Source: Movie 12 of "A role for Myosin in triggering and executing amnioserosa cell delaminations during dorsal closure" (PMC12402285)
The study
The authors film living Drosophila embryos during dorsal closure, when the epidermal sheets move over the amnioserosa, an extra-embryonic epithelium. They alter non-muscle myosin activity in all or some amnioserosa cells and follow individual cells, including any that leave the epithelium.

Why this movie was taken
It tests groups of altered cells beside normal ones. Genotype: ECad:GFP; prd-GAL4/UAS-NLS:mCh; UAS-ctMLCK. Green is E-cadherin (cell outlines). Red is nuclear mCherry, marking prd-GAL4 cells (alternate segments of epidermis and amnioserosa), which also express constitutively active myosin light chain kinase, used to raise myosin activity. Single panel, dorsal view, confocal projection, about 2 min per frame; printed clock 20 to 214 min (its zero is not stated). Scale bar 10 µm.

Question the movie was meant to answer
How do red-marked and unmarked amnioserosa cells compare in apical size and behaviour over time?

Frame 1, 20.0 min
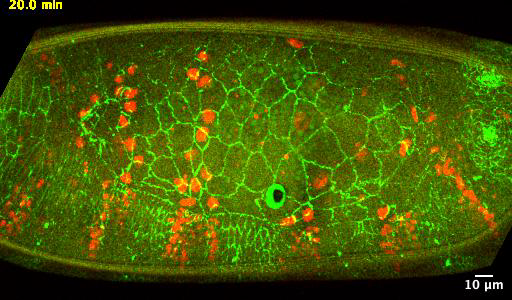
Dorsal closure is under way in this embryo, with a broad amnioserosa still exposed between the two epidermal flanks. The amnioserosa is a single layer of large, thin cells joined by E-cadherin junctions. From other work, its cells pulse and shrink apically as actomyosin contracts, and some drop out of the layer; this pull works with the actin cable at the epidermal edge to draw the flanks together. Myosin light chain kinase phosphorylates the myosin regulatory light chain, so the constitutively active form should raise contractility in the prd-GAL4 stripes, marked by nuclear mCherry, leaving unmarked neighbours as internal controls.

The two populations already differ. Many marked amnioserosa cells, especially in the row crossing the anterior half, are so narrow that the nucleus nearly fills the E-cadherin outline, whereas unmarked cells between the stripes are broad polygons. The likely reading is that marked cells have contracted and stretched their softer neighbours, but one frame cannot show that history. A few dimmer marked nuclei lie in the more posterior amnioserosa within or near larger outlines, perhaps reflecting weaker or later expression. Along the better-seen flank, epidermal cells are narrow and elongated toward the dorsal midline, with marked nuclei in segmental clusters.

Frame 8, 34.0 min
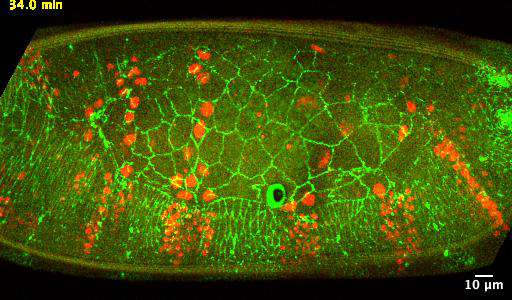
The marked cells hold their contracted state through this interval. The row crossing the anterior half still has all its marked nuclei in tight E-cadherin outlines, with no clear loss from the layer, so the small apices are sustained rather than one phase of a pulse. Unmarked neighbours remain broad, and their junctions become no straighter, so nothing here reports rising tension in them.

The better-seen leading edge moves about 8 µm dorsally beside the unmarked epidermis, but the central amnioserosa shifts about 5 µm the same way. More than half of that advance is therefore the embryo rolling, which also brings more marked epidermis into view, and only a few micrometres is closure. At the anterior end, an E-cadherin loop bordered by marked nuclei narrows gradually toward a dense cluster that still holds a small ring at 34 min. This fits apical contraction or closure of the anterior corner, though rolling could contribute. Among the dimmer posterior cells, one nucleus now lies near converging junctions, perhaps showing delayed constriction, while others still occupy larger outlines.

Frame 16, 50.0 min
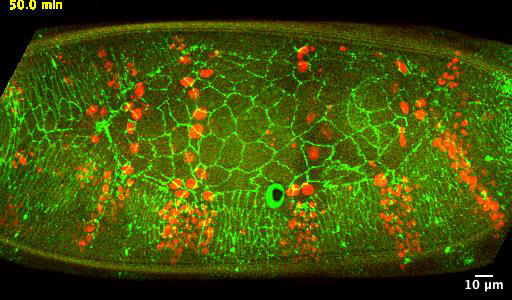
The embryo now rolls back, so the central amnioserosa shifts about 5 µm toward the nearer flank and the far epidermis comes into view behind small clustered marked nuclei. The nearer leading edge still gains about 4 µm in the opposite direction, which is real closure. Marked nuclei in the far part of the anterior-half row crowd toward the middle, so the contracted row is probably shortening, though the roll contributes. No marked cell is clearly lost.

Unmarked cells between the stripes remain much broader. In the posterior half, from about 42 min, a rounded, finely meshed E-cadherin pattern shows through several amnioserosa cells, whose own junctions cross it. Its cells are far smaller than amnioserosa cells, so it is probably an internal epithelium such as gut lying just beneath, rather than a deformed surface cell. Beside it, a marked nucleus overlaps a tiny E-cadherin loop until about 46 min and lies outside it at 50 min, so its body probably sits beneath a very small apex; this alone does not show extrusion. The dimmer posterior nuclei draw closer together but still lie among broad outlines.

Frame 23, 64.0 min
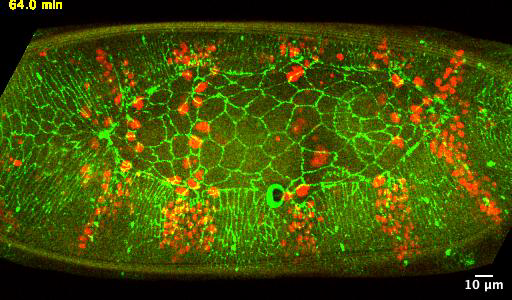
The far flank now comes fully into view. Its leading edge appears as a nearly continuous E-cadherin line, shifted about 8 µm toward the middle, while the nearer edge barely moves. The central amnioserosa shifts about 4 µm the same way, so embryo rolling accounts for part of this, but the gap between the edges does narrow, showing real closure.

The contracted anterior-half row shortens with this narrowing. Most of its marked nuclei remain in tight outlines, but three near the far end rearrange: one, initially beside the others, slides past them to lie against broad unmarked cells. Its cell body probably bulges under a neighbour, displaced from a small apex; extrusion is not shown. Unmarked cells between the stripes stay broad, with those beside the far edge looking flattened along it.

The dim posterior nuclei become broader and blurrier, one with a junction crossing it. They probably lie deeper or have flattened, giving no support for delayed constriction there.

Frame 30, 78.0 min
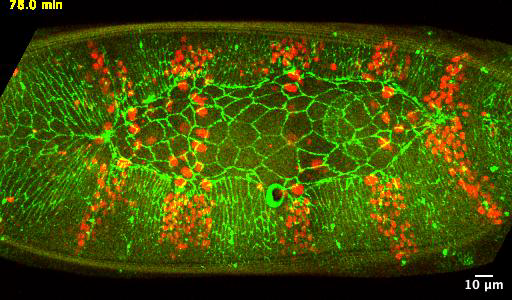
Both epidermal flanks now advance, so this interval's narrowing is closure with little embryo rolling. The unmarked epidermis just behind the contracted row bows dorsally on each side, and the far leading edge lags by about 6 µm at the middle marked stripe, making it scalloped. Raised myosin activity probably makes the marked epidermis resist stretching, though local amnioserosa pull could contribute. The posterior corner sharpens and moves inward as its margins converge.

As the opening narrows, the anterior-half row shortens and becomes less single-file, with nuclei slipping to its anterior side. The one that slid out of line earlier dims from about 70 min and is barely visible under a broad unmarked outline at 78 min, so it is probably sinking below the layer, the first of the row to do so. Unmarked cells remain larger, but those near the far edge flatten along it.

Of the two dim posterior nuclei, one fades almost away and the other shrinks against a junction near the closer edge. The outlines around them persist, so these nuclei probably move deeper; extrusion itself is not visible.

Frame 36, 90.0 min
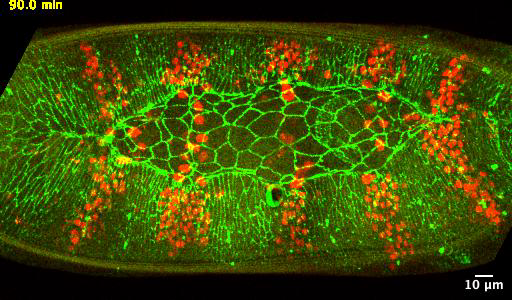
Both flanks advance, with the far edge gaining about 4–5 µm along its length and the nearer one 2–6 µm, most at the first marked stripe. The far middle stripe keeps pace but still lags by 5–6 µm, so any resistance from its raised myosin does not block advance. The nearer edge, wavy before, becomes a smooth E-cadherin line with amnioserosa cells flattened against it, probably reflecting cable tension and cell crowding.

The anterior-half row is now losing marked cells from the surface. The dimmed nucleus on its anterior side and a second one nearer the closer flank both disappear beneath unmarked outlines by about 86 min. Near that end, another has slid posteriorly out of its small E-cadherin loop and dims by 90 min. The remaining junctions of the row align into a nearly straight line with nuclei just posterior to it, so the marked apices are probably minute and cell bodies lie beneath neighbours. This sequence fits delamination, though final exit is not seen. Central unmarked cells stay broad.

The fading posterior nucleus reappears by 80 min and persists, so its earlier dimming probably reflected depth or focus.

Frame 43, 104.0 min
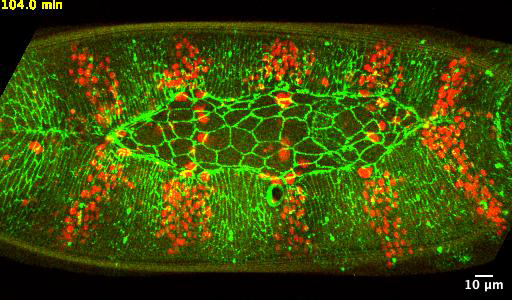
Closure advances evenly on the far flank, by 3–4 µm, while the nearer edge moves 4–5 µm at the marked stripes but only about 2 µm at the unmarked epidermis. The nearer edge therefore loses most of its scalloping as its marked stripes catch up, whereas the far stripes still lag by 5–6 µm. Raised myosin probably stiffens these stripes without holding them back for long.

The anterior-half row continues to lose marked nuclei: two near its closer half, one already displaced and dim and the other beside pinched junctions, disappear by about 98 min. In the anterior corner, two nuclei slide posteriorly and dim until only faint signal lies beneath a broad outline. Their cell bodies probably sink under neighbours from minute apices; final departure is not shown. Central unmarked cells stay broad, though nearer the edges the layer is crowded.

From about 96 min, a large, lumpy mCherry-positive body travels through the anterior region at about 3 µm/min, independently of the epidermis. It is probably a hemocyte carrying engulfed mCherry, though its identity and the debris's origin are unproven.

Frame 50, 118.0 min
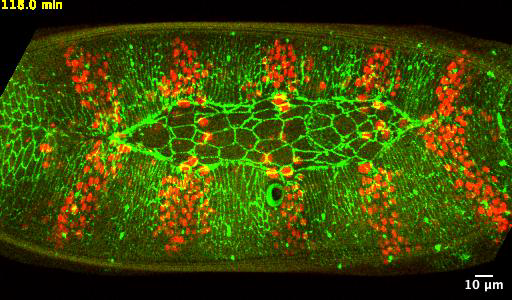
Closure now advances from both flanks, and the far marked stripes catch up: they gain about 5 µm against about 3 µm for the unmarked epidermis, so the middle stripe's lag falls to about 3 µm. The nearer edge gains 2–4 µm. Both corners zip inward, the anterior by a few micrometres and the posterior by at least 5 µm, behind converging E-cadherin-rich edges.

The anterior-half row keeps losing marked cells one at a time. A nucleus near its far end vanishes by about 110 min. Another, nearer the closer edge, slides out of a tiny pinched E-cadherin loop by 112–114 min, lies briefly under a broad outline and fades by 118 min. Two distinct central nuclei remain and draw closer. Unmarked central cells stay broad, as does the large cell filling the anterior corner, where the faint marked nucleus is barely traceable. In the more posterior amnioserosa, small nuclei lie near a junction and by the near edge, perhaps displaced beneath neighbours.

The anterior mCherry-positive body travels posteriorly until about 108 min, then reverses and slows, while a second approaches it. This independent movement strengthens the hemocyte interpretation, without revealing where their mCherry came from.

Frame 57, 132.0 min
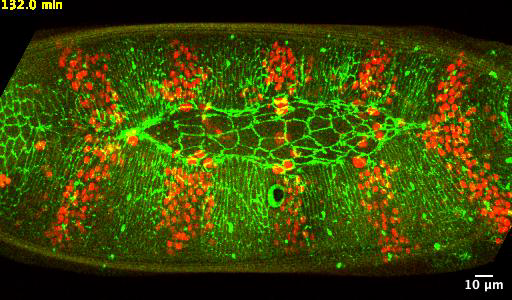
The contracted anterior-half row now loses its last central cells from the surface, the clearest example of probable delamination so far. At 118 min, one of its two central nuclei still sat in bright, tightly pinched junctions. By 122 min it has slid beside a small E-cadherin loop, and by 124 min both nuclei lie under broad outlines. They drift posteriorly and fade after about 128 min, while junctions of unmarked neighbours span the region. These cells have probably given up their minute apices and sunk below the layer, though a depth shift could contribute to the fading and final exit is not seen. A third nucleus, near the next stripe, still lies small against a junction at 124 min, then broadens and blurs by 132 min.

Closure continues from both flanks, with the nearer edge advancing about 3–4 µm and the far one about 2–3 µm. The anterior corner moves about 5 µm posteriorly behind dense, converging E-cadherin, and the posterior corner moves about 7 µm anteriorly, narrowing that end toward a slit. Central unmarked cells remain broad, but those along both edges are flattened.

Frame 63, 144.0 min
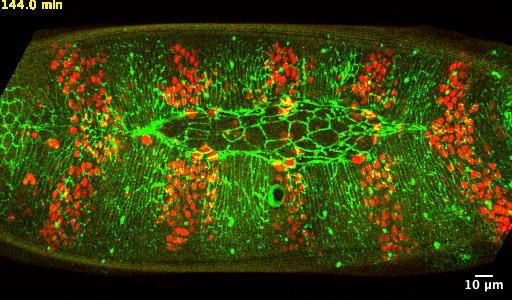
Closure is now strongest as zipping at both ends. The posterior corner jumps about 10 µm anteriorly, mostly by 138 min, as the small outlines there collapse into a dense E-cadherin seam. The anterior corner moves about 8 µm posteriorly behind converging edges. The first marked stripe on the far flank gains about 4 µm, erasing its lag, while the nearer flank gains 2–3 µm and both edges remain far apart at the middle stripe. Raised myosin may therefore slow advance locally without preventing it.

Marked amnioserosa cells become still scarcer at the surface. The prominent nucleus left in the middle row persists, blurred against a junction, and several near the posterior end become hard to distinguish amid the collapsing outlines. This fits further sinking, though departure is not visible. Unmarked central cells still hold the largest apices.

A rounded mCherry-positive body moves with the anterior corner. It can be followed back to a marked margin cell that lay under E-cadherin until about 120 min, so it is probably a cell sunk beneath the converging edges. Other bodies move independently through the anterior epidermal region, one at about 4 µm/min from 132 to 136 min, and are probably hemocytes.

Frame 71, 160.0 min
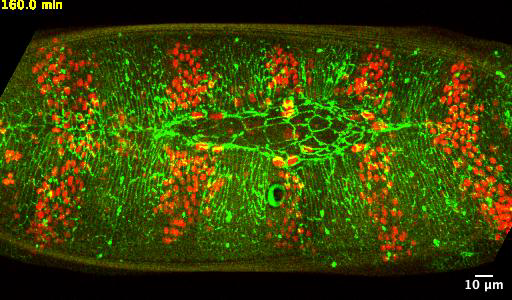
Closure now runs mainly as zipping from the anterior. The corner advances about 10 µm posteriorly, leaving a thin E-cadherin line where the flanks meet, and the anterior opening narrows by several micrometres, while the posterior corner holds its place. The edges hardly approach at the middle marked stripe, so the gap takes on a teardrop shape. Local resistance there could produce this, but zipping from the ends would also leave the middle widest. The foremost epidermal stripe shifts several micrometres anteriorly, perhaps with head involution, so the epidermis between it and the corner lengthens along the body.

Unmarked amnioserosa still holds the broadest apices posteriorly. In the anterior half its junctions become sparse and faint, with blurred marked nuclei showing beneath, so the layer there is probably sinking as the flanks converge, though focus could contribute. The remaining distinct marked nuclei sit mainly along the edges.

The rounded marked body at the corner travels with it, then disappears by 160 min, probably internalised beneath the seam. A diffuse mCherry patch stays beneath the new seam, possibly internalised marked cells or debris.

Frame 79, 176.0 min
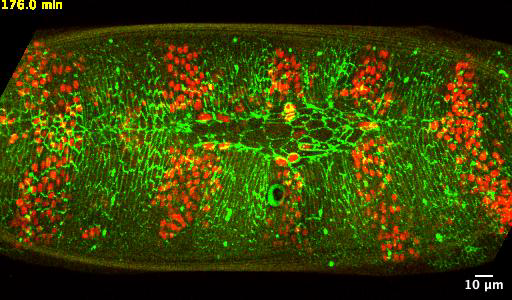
Zipping continues but slows at the anterior end, where the corner advances about 6 µm posteriorly along the anterior part of the first marked trunk stripe. Two marked cells on each margin of that stripe still face each other across an open slit, matching stripe to stripe. The posterior corner moves about 5 µm inward. The middle stripe remains the widest part of the opening but narrows by about 3 µm, so any resistance from raised myosin there is yielding.

Unmarked amnioserosa cells in the posterior half still form the clearest outlines, but their apices are smaller and more crowded, so normal cells are now also shrinking apically as space runs out. Anteriorly, junctions are sparse between the converging edges, supporting sinking of that layer. Marked nuclei remain in compact groups along the edges, with one stacked tightly at the far middle stripe; no new delamination is clear.

The foremost stripe shifts about 10 µm anteriorly, further lengthening the epidermis behind it. The diffuse mCherry patch stays beneath the closed seam, consistent with internalised material.

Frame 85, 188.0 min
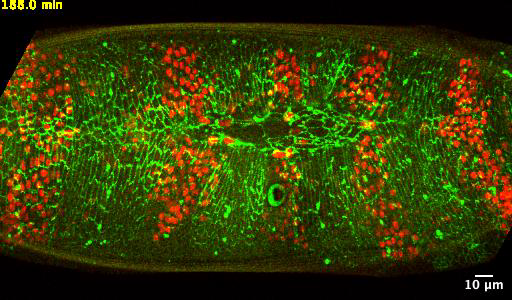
The anterior corner advances only about 5 µm, but the slit just ahead of it narrows from roughly 12 to 5 µm, bringing the facing marked margin cells of the first trunk stripe close together. The posterior corner barely moves. Both flanks also converge at the middle stripe, by about 3–4 µm each, weakening the teardrop shape; any resistance from raised myosin there has not stopped closure.

The compact group of marked cells at the far middle stripe persists until about 184 min. One nucleus then slips outward toward the flank, and by 188 min only a small remnant stays against the edge. These cells are probably being drawn beneath the advancing epidermis, though a depth change could contribute and exit is not visible. Unmarked posterior amnioserosa cells still have distinct outlines, but their apices are smaller and more crowded, continuing the late shrinkage of normal cells. The anterior layer remains largely without clear junctions.

Behind the corner, the once straight E-cadherin seam becomes irregular and harder to distinguish from neighbouring junctions, probably as the paired edges remodel into continuous epidermis. The foremost stripe moves several micrometres farther anteriorly.

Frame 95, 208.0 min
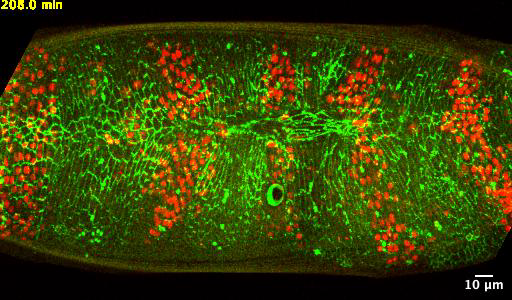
Closure now proceeds from both ends. The posterior corner, nearly static in the previous interval, moves at least 5 µm anteriorly, clearly from about 198 min. The anterior slit closes past the facing marked margin cells of the first trunk stripe, carrying the corner about 15 µm posteriorly. At the middle stripe the near flank moves dorsally about 5–6 µm and the far edge barely shifts. This leaves the last broad pocket posteriorly.

In that pocket, unmarked amnioserosa cells change from polygons to slender shapes along the body axis, and their E-cadherin junctions gather into a dense bundle at the posterior corner. The converging flanks are probably squeezing them, with their own contraction contributing. One marked nucleus near the near edge flattens alongside them and fades, and the far-edge remnant persists but shrinks; neither is seen leaving.

Along the closed anterior seam, epidermal cells now show clear polygonal outlines, consistent with remodelling after the flanks joined. The foremost stripe keeps moving anteriorly.

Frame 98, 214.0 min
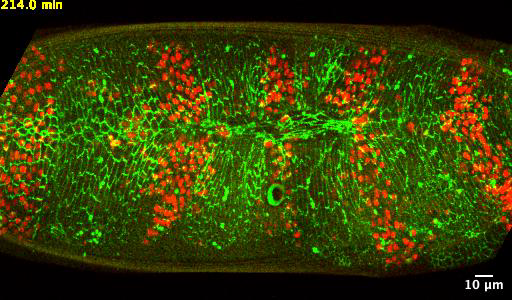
Closure nears completion but is unfinished when the movie ends. The slit between the first and middle marked stripes collapses, mostly by 212 min, and its two E-cadherin edges come together in one irregular band. This is probably flank-to-flank contact along its length, since the posterior corner hardly moves. The flanks still do not meet at the middle stripe, where matching marked groups face each other across a small gap. This fits delayed closure there, though local geometry could contribute.

In the remaining posterior pocket, unmarked amnioserosa cells pack further into thin, parallel outlines as the flanks squeeze them. The marked nucleus at the far edge persists, edged by an E-cadherin loop from 212 min, so the shrinkage noted earlier did not lead to its loss.

Overall, marked amnioserosa cells had small apices early and several sank from view, whereas unmarked cells stayed broad until late crowding. This supports raised myosin promoting apical constriction and probably delamination, without preventing closure.

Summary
Dorsal closure joins two epidermal flanks over a shrinking amnioserosa, driven (from other work) by amnioserosa contraction, leading-edge actin cables and zipping. Here prd-GAL4 stripes also express constitutively active MLCK, expected to raise myosin activity. At 20 min many marked amnioserosa cells, especially in the anterior-half row, already have E-cadherin outlines barely larger than their nuclei, while unmarked cells are broad polygons. Until about 64 min the embryo rolls one way and back, masking part of the closure. From about 70 min the row loses its cells one after another: nuclei slip from pinched junctions, lie briefly under broad unmarked outlines and fade, from about ten distinct nuclei at 64–78 min to two or three by 118–132 min. Central unmarked cells stay broad until roughly 160 min, then shrink and crowd. The posterior corner zips inward by about 30 µm between 78 and 144 min, then mostly pauses until about 198 min. The anterior corner zips at about 0.7 µm/min from 132 to 160 min, slows, then closes its slit by 208 min. At 214 min closure is nearly complete, with a small gap at the middle marked stripe and unmarked amnioserosa squeezed into thin parallel outlines posteriorly.

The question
Mostly answered for apical size, partly for behaviour. Many marked amnioserosa cells have much smaller apices than unmarked cells from the first frame (20 min) and keep them until they disappear singly (about 70–132 min), most clearly at 118–132 min. Unmarked cells stay broad through 144 min and shrink only late (176–214 min), as the flanks squeeze them. The paper's stripe embryo without ctMLCK (Movie 10) supports a kinase effect: E-cadherin lines cross 17–45% of marked nuclei there up to 18 min, against 63–74% here at 20–64 min. The difference is less clear later, as control cells shrink too, and this compares one embryo each. A few dim posterior nuclei lie in broad outlines. Delamination is probable but unproven, because the projection hides depth, and the initial constriction happened before filming.

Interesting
1. The far leading edge lags by 5–6 µm at marked epidermal stripes (78–104 min), then catches up by about 118–144 min. The edge looks smooth at the stripes in Movie 10, so raised epidermal myosin may stiffen these cells; in other work the lateral epidermis actively counteracts amnioserosa pull (PMC9148979). The middle stripe closing last says little, since Movie 10 also closes there last. Moderate confidence in the lag, low in its cause. Test: restrict ctMLCK to one tissue and measure recoil after laser cuts.

2. Dim posterior marked nuclei lie in broad outlines, unlike bright nuclei in tight ones (20 min). Constriction may need a threshold of MLCK activity. Low confidence, because these nuclei may instead lie deep beneath neighbours. Test: correlate mCherry with tagged myosin and apical area in z-stacks, and vary GAL4 activity with temperature.

3. Lumpy mCherry-positive bodies travel independently of the epithelium at about 3–4 µm/min (about 96–136 min). They may be hemocytes carrying mCherry debris. A moving mCherry body also appears in Movie 10, so they need not result from ctMLCK. Moderate confidence that they are motile cells, low in the debris's origin. Test: label hemocytes separately, add a caspase reporter, and count the bodies with and without ctMLCK.

